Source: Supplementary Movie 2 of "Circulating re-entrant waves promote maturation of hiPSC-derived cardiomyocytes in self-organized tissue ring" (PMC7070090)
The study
The authors plate cardiomyocytes derived from human induced pluripotent stem cells (line 253G1) in wells with a central silicone (PDMS) pillar. The cells gather around the pillar into a ring of tissue. The authors study electrical activity in these rings, the state of the cells, and a mathematical model of the ring.

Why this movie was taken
It is part of the basic description of activity in the rings. The cells express the calcium sensor GCaMP3 (green, brighter when calcium rises). It is widefield fluorescence, with the whole ring in view. The supplement says several rings are shown; the first and last frames each hold one ring and the two differ in outline, so the rings probably appear one after another. No drug or electrical stimulus is mentioned for this movie. The methods give 30 frames per second for calcium imaging, but playback speed, culture day and scale are not stated here; the usual pillar is 3 mm wide. No clock or scale bar is visible in the two frames seen.

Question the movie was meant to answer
How does the calcium signal behave in space and time in each ring, and is it the same from ring to ring?

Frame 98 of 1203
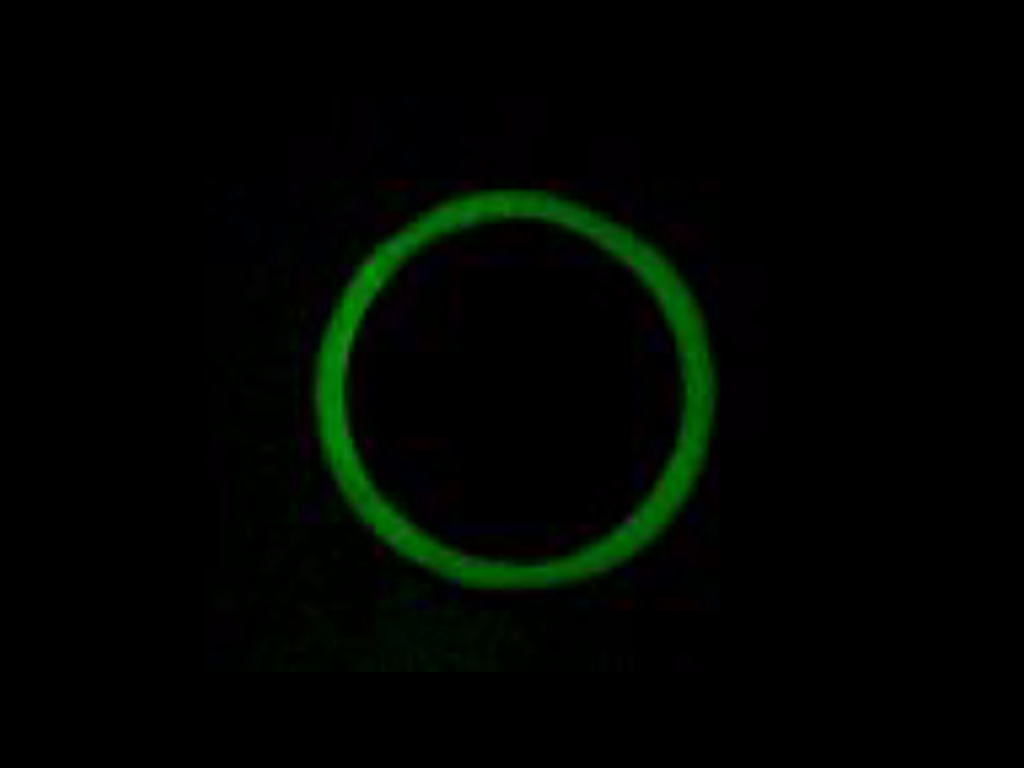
These human iPSC-derived cardiomyocytes have joined into a closed ring of tissue around a silicone pillar, which occupies the dark, cell-free centre. In cardiomyocytes generally, an action potential opens L-type calcium channels, the entering calcium triggers release from the sarcoplasmic reticulum, and the rise drives contraction. SERCA pumps and sodium-calcium exchange then clear it. Gap junctions pass the depolarisation to neighbours, so GCaMP3 brightness reports, with some lag, where excitation has recently been.

The ring shape makes the path matter. A spontaneous pacemaker site would send two wavefronts in opposite directions, and they would meet and die because each runs into refractory tissue. If one direction is blocked, a single wave could keep circulating, provided the cells ahead recover before it returns. The title shown just before labels this a self-organized tissue ring "with 0 Reentrant Wave". That is the authors' reading, which the cells' own activity should confirm or contradict.

Now the GCaMP3 signal runs without a gap around the whole circumference, so the sensor-expressing tissue looks continuous, though this does not prove electrical coupling everywhere. The signal is somewhat higher along one flank, with no sharp front. The ring is still fading in from the title, so its overall brightness says nothing yet about calcium. The unevenness could reflect tissue thickness, sensor expression or leftover calcium, and one frame cannot decide.

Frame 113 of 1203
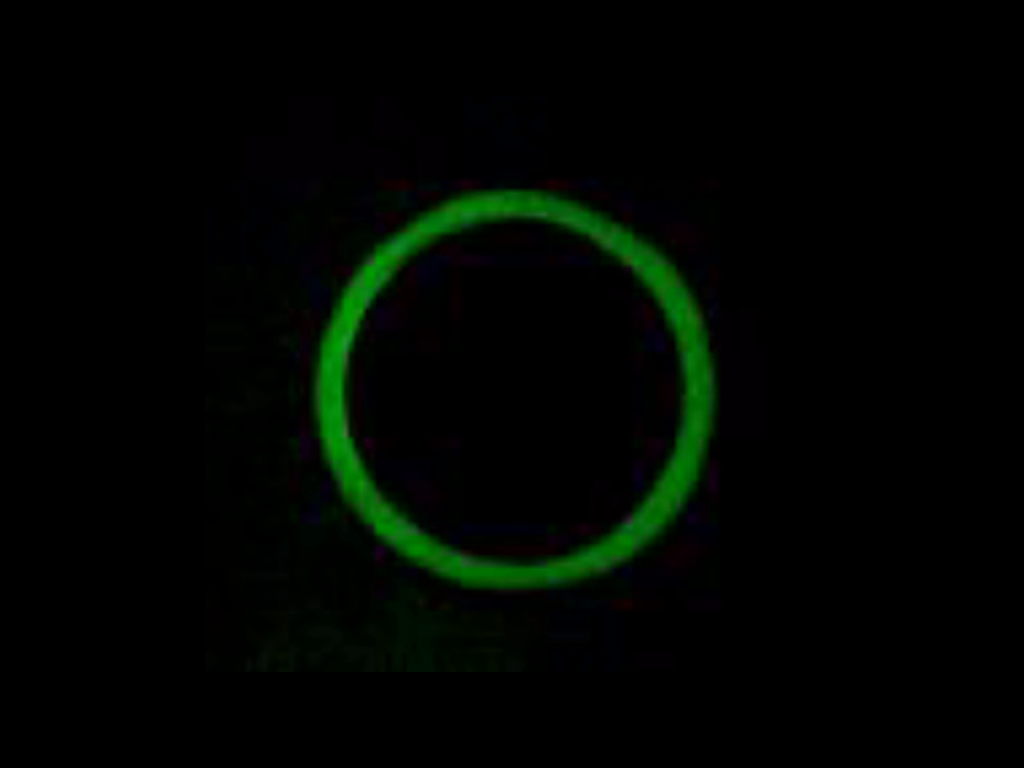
The ring's cells are holding calcium steady all around the circumference. The slight brightening in the first frames is the clip finishing its fade-in from the title: every arc and the haze outside the tissue rise in proportion, so it is not calcium entering the cells. GCaMP3 then stays flat for more than ten frames, which argues against my earlier suggestion of a late decaying transient.

No front can be followed, so neither a pacemaker site nor a direction of travel can be assigned. Cells resting between beats would look like this. So, less probably, would excitation returning so often that SERCA and the exchanger cannot clear calcium, with GCaMP3's slow decay smoothing the ripple. Only a deeper fall or a clear upstroke would separate them. The same flank remains brightest throughout, which favours a fixed difference in tissue thickness or sensor expression over a passing wave.

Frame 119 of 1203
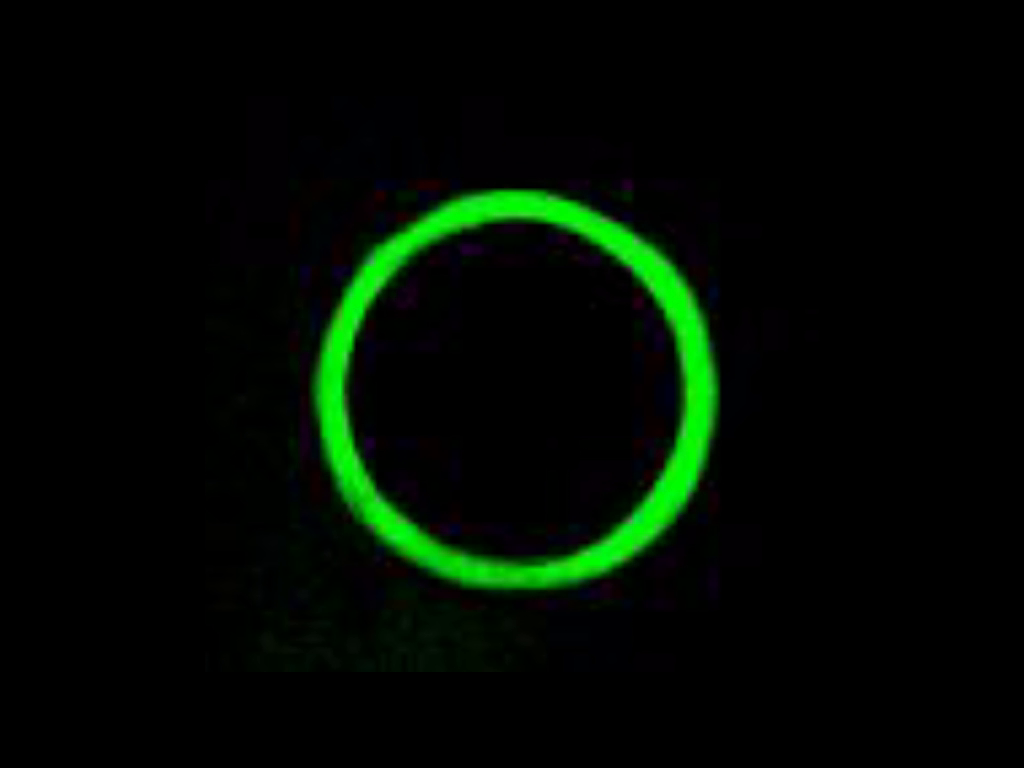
The ring's cells have now fired a full calcium transient, almost together. GCaMP3 jumps first in one arc and both flanks beside it, while the opposite arc, no dimmer before the beat, stays near its resting level. That arc then rises within a few frames, leaving the whole circumference bright, perhaps clipped at the display's maximum.

Both flanks rising together and the far arc last suggest excitation starting in or near the first arc and spreading both ways through gap junctions. The two fronts would meet and end in refractory tissue. A single circulating wave should instead bring up one flank well before the other. Conduction nearly outruns the frame spacing, so the exact pacemaker site and collision are not resolved.

This clear upstroke from a low, even level settles the earlier ambiguity: the plateau was probably rest between beats, not excitation too frequent for calcium to clear. Clearance has not visibly begun.

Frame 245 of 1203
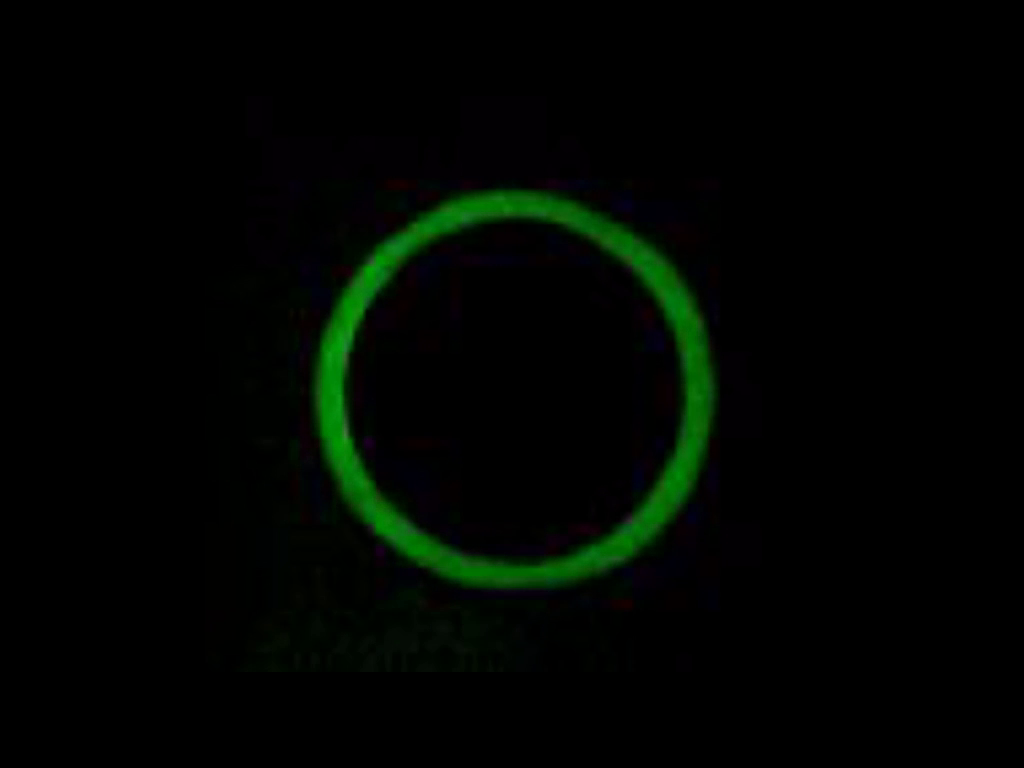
The ring's cells have cleared the calcium from their shared beat and returned to rest. GCaMP3 falls most of the way within about 20 frames around the whole circumference, then dims slightly more and settles into a low plateau. The quick fall fits SERCA refilling the sarcoplasmic reticulum while sodium-calcium exchange exports the calcium that entered. The small remaining decline could be late clearance or slow release of calcium from the sensor.

Every arc then stays low together for roughly the next 100 frames, with no second beat and no front. A sustained circulating wave would leave some arc recently excited, so this supports one wave spreading both ways and dying out, followed by quiet. Spontaneous pacing is therefore slow: the pause already lasts several times longer than the calcium transient, so cells have ample time to recover fully before the next beat. The flank that was brightest before the beat is again brightest at rest, as a lasting difference in thickness or sensor expression would predict.

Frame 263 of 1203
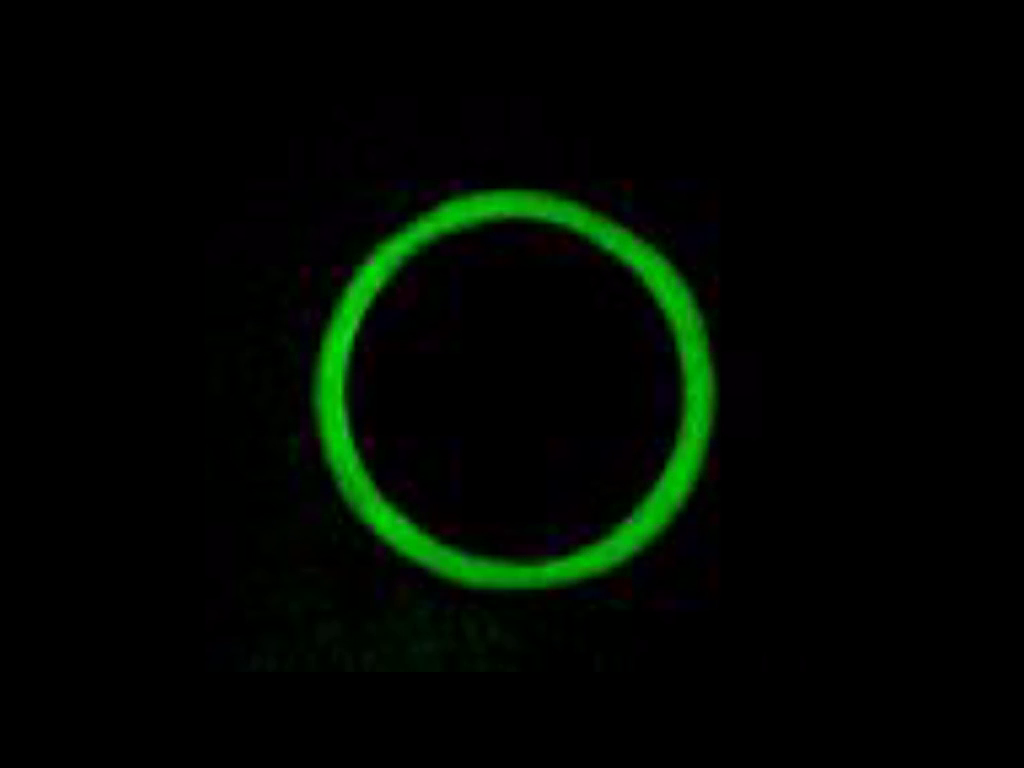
The ring's cells have fired a second shared beat in the same sequence as the first and are now clearing its calcium. GCaMP3 rises first in one arc and down both neighbouring flanks, while the opposite arc is still near rest. Three frames later that arc has risen most of the way, and soon the whole circumference is at its brightest.

A repeat of this order, starting from quiet, strengthens the case for one spontaneous pacemaker region sending two wavefronts around the ring, rather than a circulating wave. The fronts' meeting point is still only roughly resolved. The two upstrokes lie about 132 frames apart with nothing between them, so this is the true beat interval.

The rise takes about six frames; the fall is slower and unfinished. Fast, self-reinforcing calcium release against slower removal by SERCA and the exchanger would produce this shape, with GCaMP3's own kinetics probably stretching the decay. Part of the early arc and an adjoining flank dim first, roughly as earlier activation predicts, though uneven sensor brightness also contributes.

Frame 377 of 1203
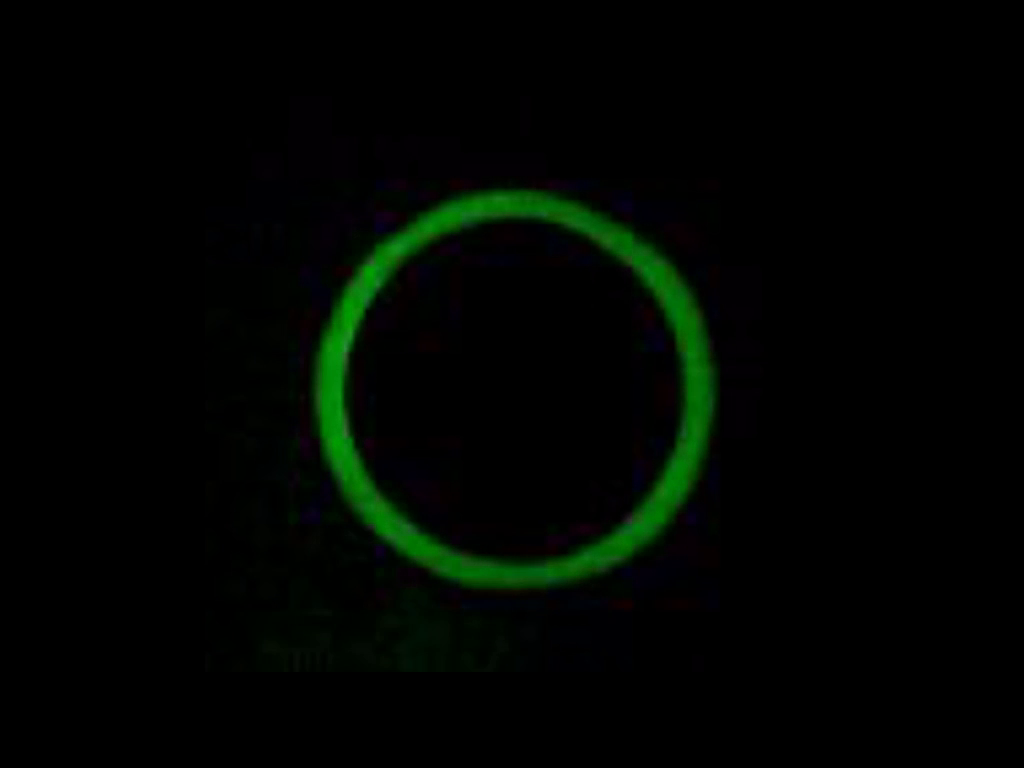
The ring's cells have finished clearing the second beat's calcium and have returned to rest. GCaMP3 falls to almost its resting level within about 20 frames around the whole circumference, then stays nearly flat. No arc brightens ahead of another and no front passes, so this beat, like the first, left no sustained re-entrant wave behind it. The flank that is brighter at rest is the same one as before, in keeping with a fixed difference in tissue or sensor.

The quiet period also bears on rhythm. A full rise and fall takes roughly 25 frames, and none occurs here, so the cells again spend about four fifths of each cycle at resting calcium. The pacemaker cells are presumably depolarising slowly towards threshold during this time, which GCaMP3 cannot show directly; models of these rings include a hyperpolarisation-activated current for it (PMC7031392). If the rhythm is regular, the next beat should come almost immediately, starting in the same arc.

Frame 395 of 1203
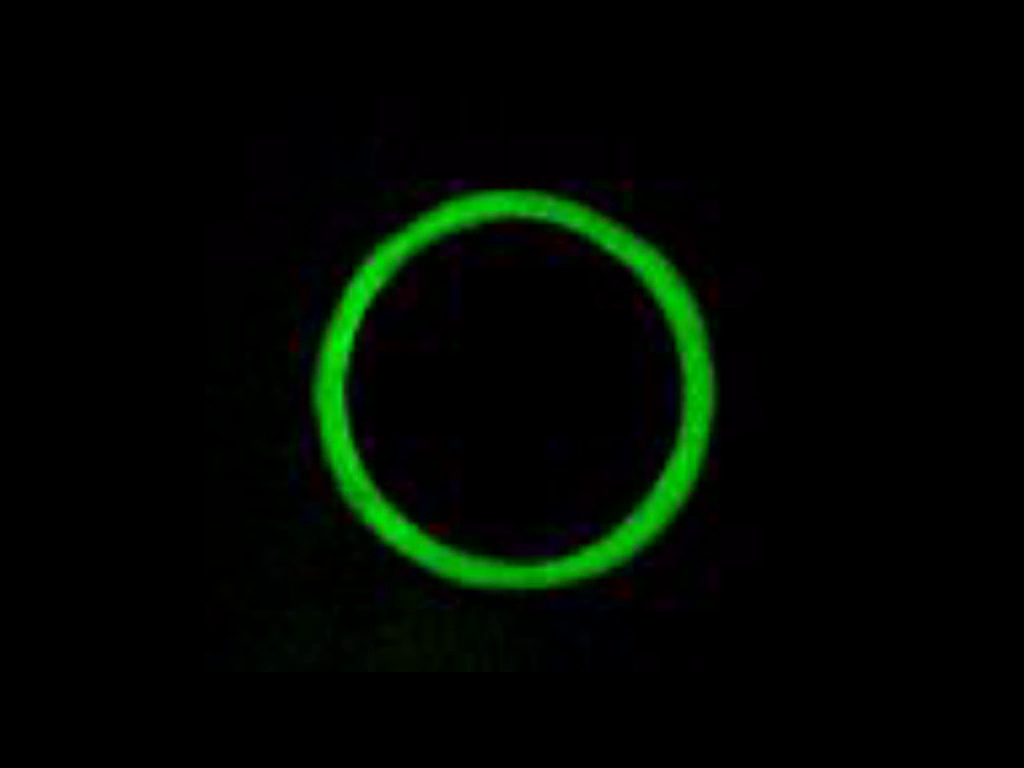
The ring's cells have fired a third shared beat, on schedule, and are already clearing its calcium. All arcs are still at rest until GCaMP3 jumps within a few frames, again in the same arc and both flanks, with the opposite arc lagging by about two and a half frames at half-rise, as in the first two beats. The upstrokes are about 132 and 133 frames apart, so one dominant pacemaker region probably sets a steady rhythm. If the clip plays in real time at 25 frames per second, as a companion clip from the study appears to, that is roughly 11 beats per minute, and each front covers its half of the ring in about a tenth of a second.

Both flanks rising still argues against a circulating wave. The flank that is brighter at rest lags slightly behind the other. Fixed sensor brightness cannot explain that lag. The earliest arc is itself centred a little toward the leading flank and the last tissue lies nearly opposite it, so an off-centre pacemaker is enough, without needing slower conduction on one side. The early arc and the leading flank now dim first, which fits their earlier activation.

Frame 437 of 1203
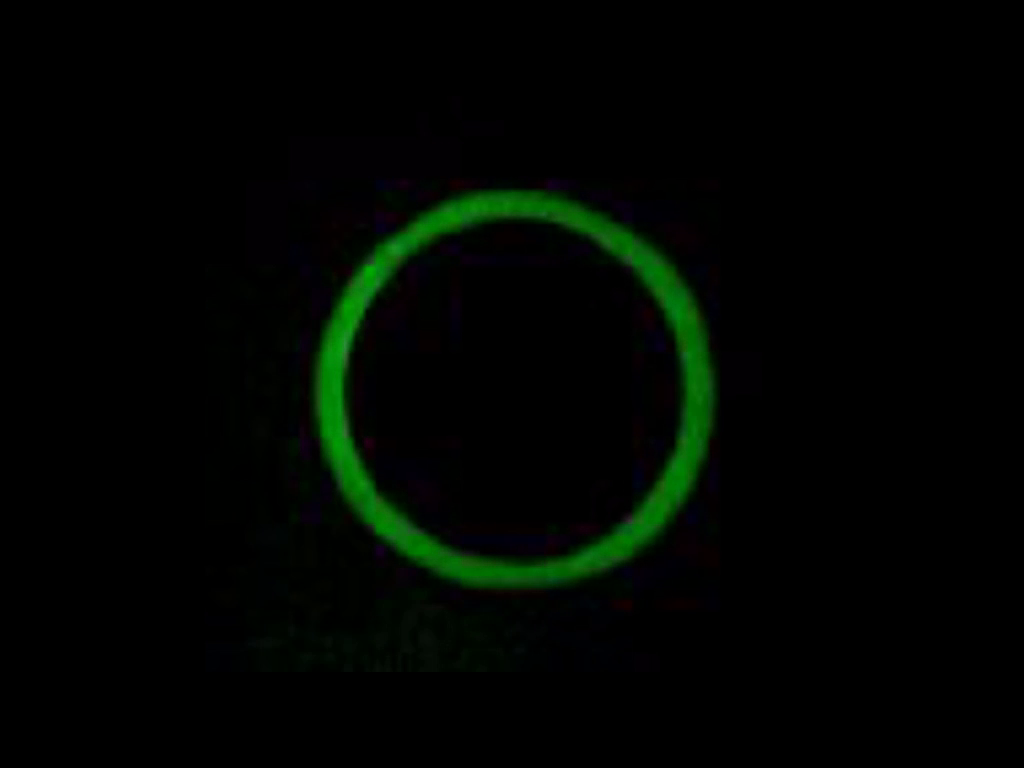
The ring's cells have finished clearing the third beat's calcium and are at rest again. GCaMP3 loses most of its remaining excess within the first seven frames, all around the circumference, then creeps down slightly and levels off. This fast phase followed by a small tail also ended the first two beats. SERCA and the exchanger therefore probably restore a similar resting state each time, which would help keep one beat like the next.

No arc brightens again and no front passes, and the moments examined are close enough together that a whole-ring beat would not be missed. A third return to quiet further weakens the case for re-entry. The same flank is brightest at rest, as before.

The tissue's outline and width barely differ between high and resting calcium. Shortening is probably restrained by the pillar, or too small to resolve here, so this does not show that the cells fail to contract.

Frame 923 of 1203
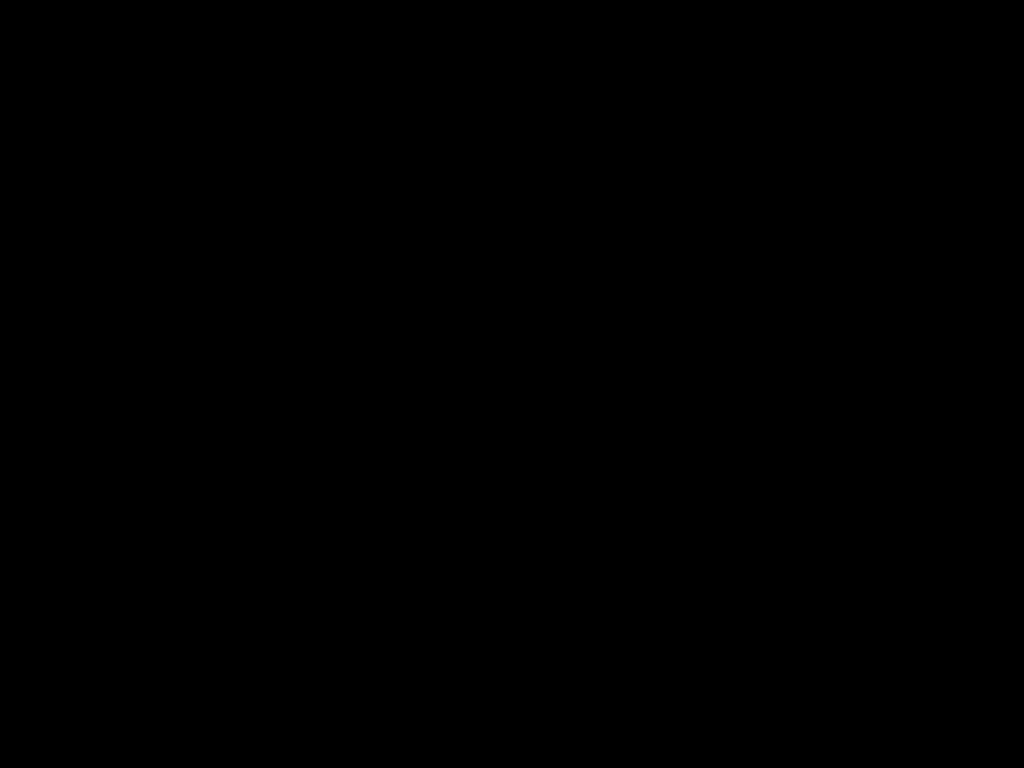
The first ring's cells gave way to a second ring, whose cells never rested together: one wave of calcium ran round and round it. The first ring stayed quiet until it left the screen soon after frame 437. A title then announced a ring "with 1 Reentrant Wave", and that ring was in view from about frame 526 to 832.

In this second ring a single GCaMP3-bright arc, a little less than half the circumference at a time, circled clockwise as displayed. It took about 11.7 frames per turn, so it completed roughly 26 turns without stopping, reversing or meeting another front. The bright arc had a steep edge ahead and a long fading tail behind, as expected when calcium is released fast at the front and removed more slowly behind it. Each cell was re-excited once per turn, so GCaMP3 swung only about 1.3- to 1.6-fold, less than the roughly two-fold swings of the first ring, probably because SERCA and the exchanger had not finished before the wave came back. Display settings may differ between rings. At 25 frames per second the rate would be about 2 per second, over ten times the first ring's, with excitation itself acting as the pacemaker.

Now no tissue is in view. This is a break between recordings, after a title announcing a ring "with 2 Reentrant Waves", and not cells going dark.

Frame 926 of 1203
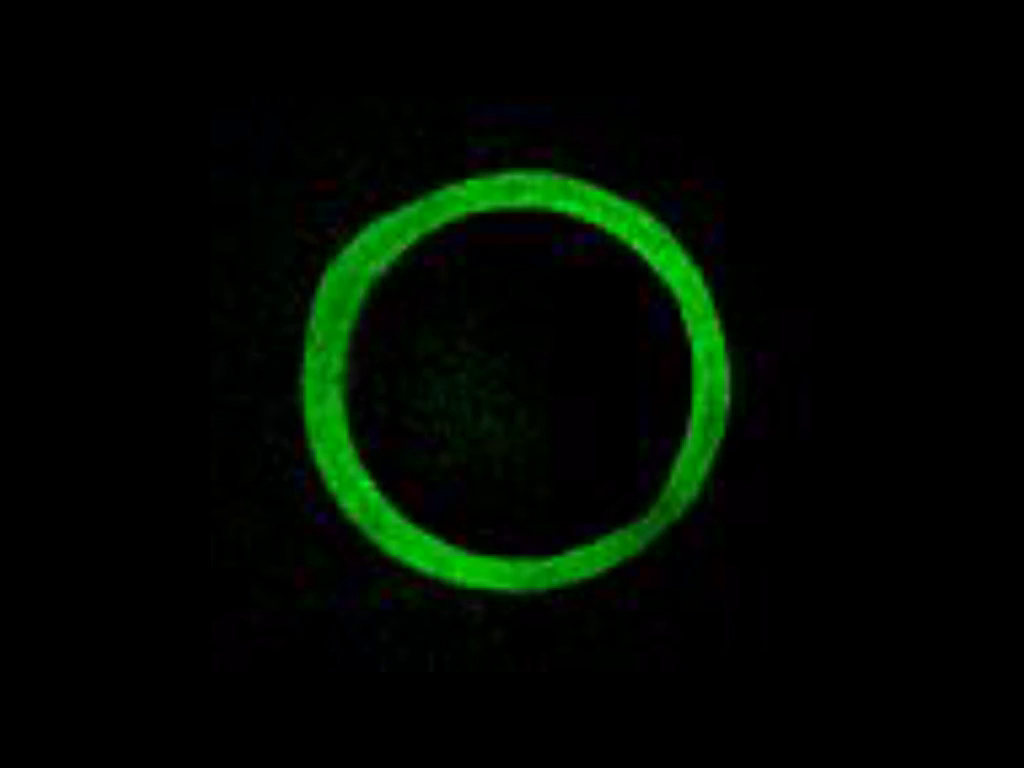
The cells in view now belong to a third ring, and they have calcium levels that differ from arc to arc, or a fixed pattern that resembles this. GCaMP3 appears abruptly around a complete circumference, broader in most places than the earlier rings, as expected at the start of a new recording rather than from cells recovering.

Two roughly opposite arcs are brighter, with dimmer stretches between them. One dim stretch lies where the tissue narrows sharply, so fewer sensor-bearing cells could explain it. The other is about as broad as its neighbours, so width alone does not, although thickness or expression might. Alternatively, the bright arcs are recently excited tissue. Two waves following each other around the ring would fit the title just shown and the spacing of the arcs; two fronts spreading from a pacemaker could look similar for a moment.

The ring has been in view for only a few frames, too short to tell. Bright arcs moving in the same rotational direction would favour re-entry; moving in opposite directions would favour a pacemaker; staying put would mean fixed unevenness.

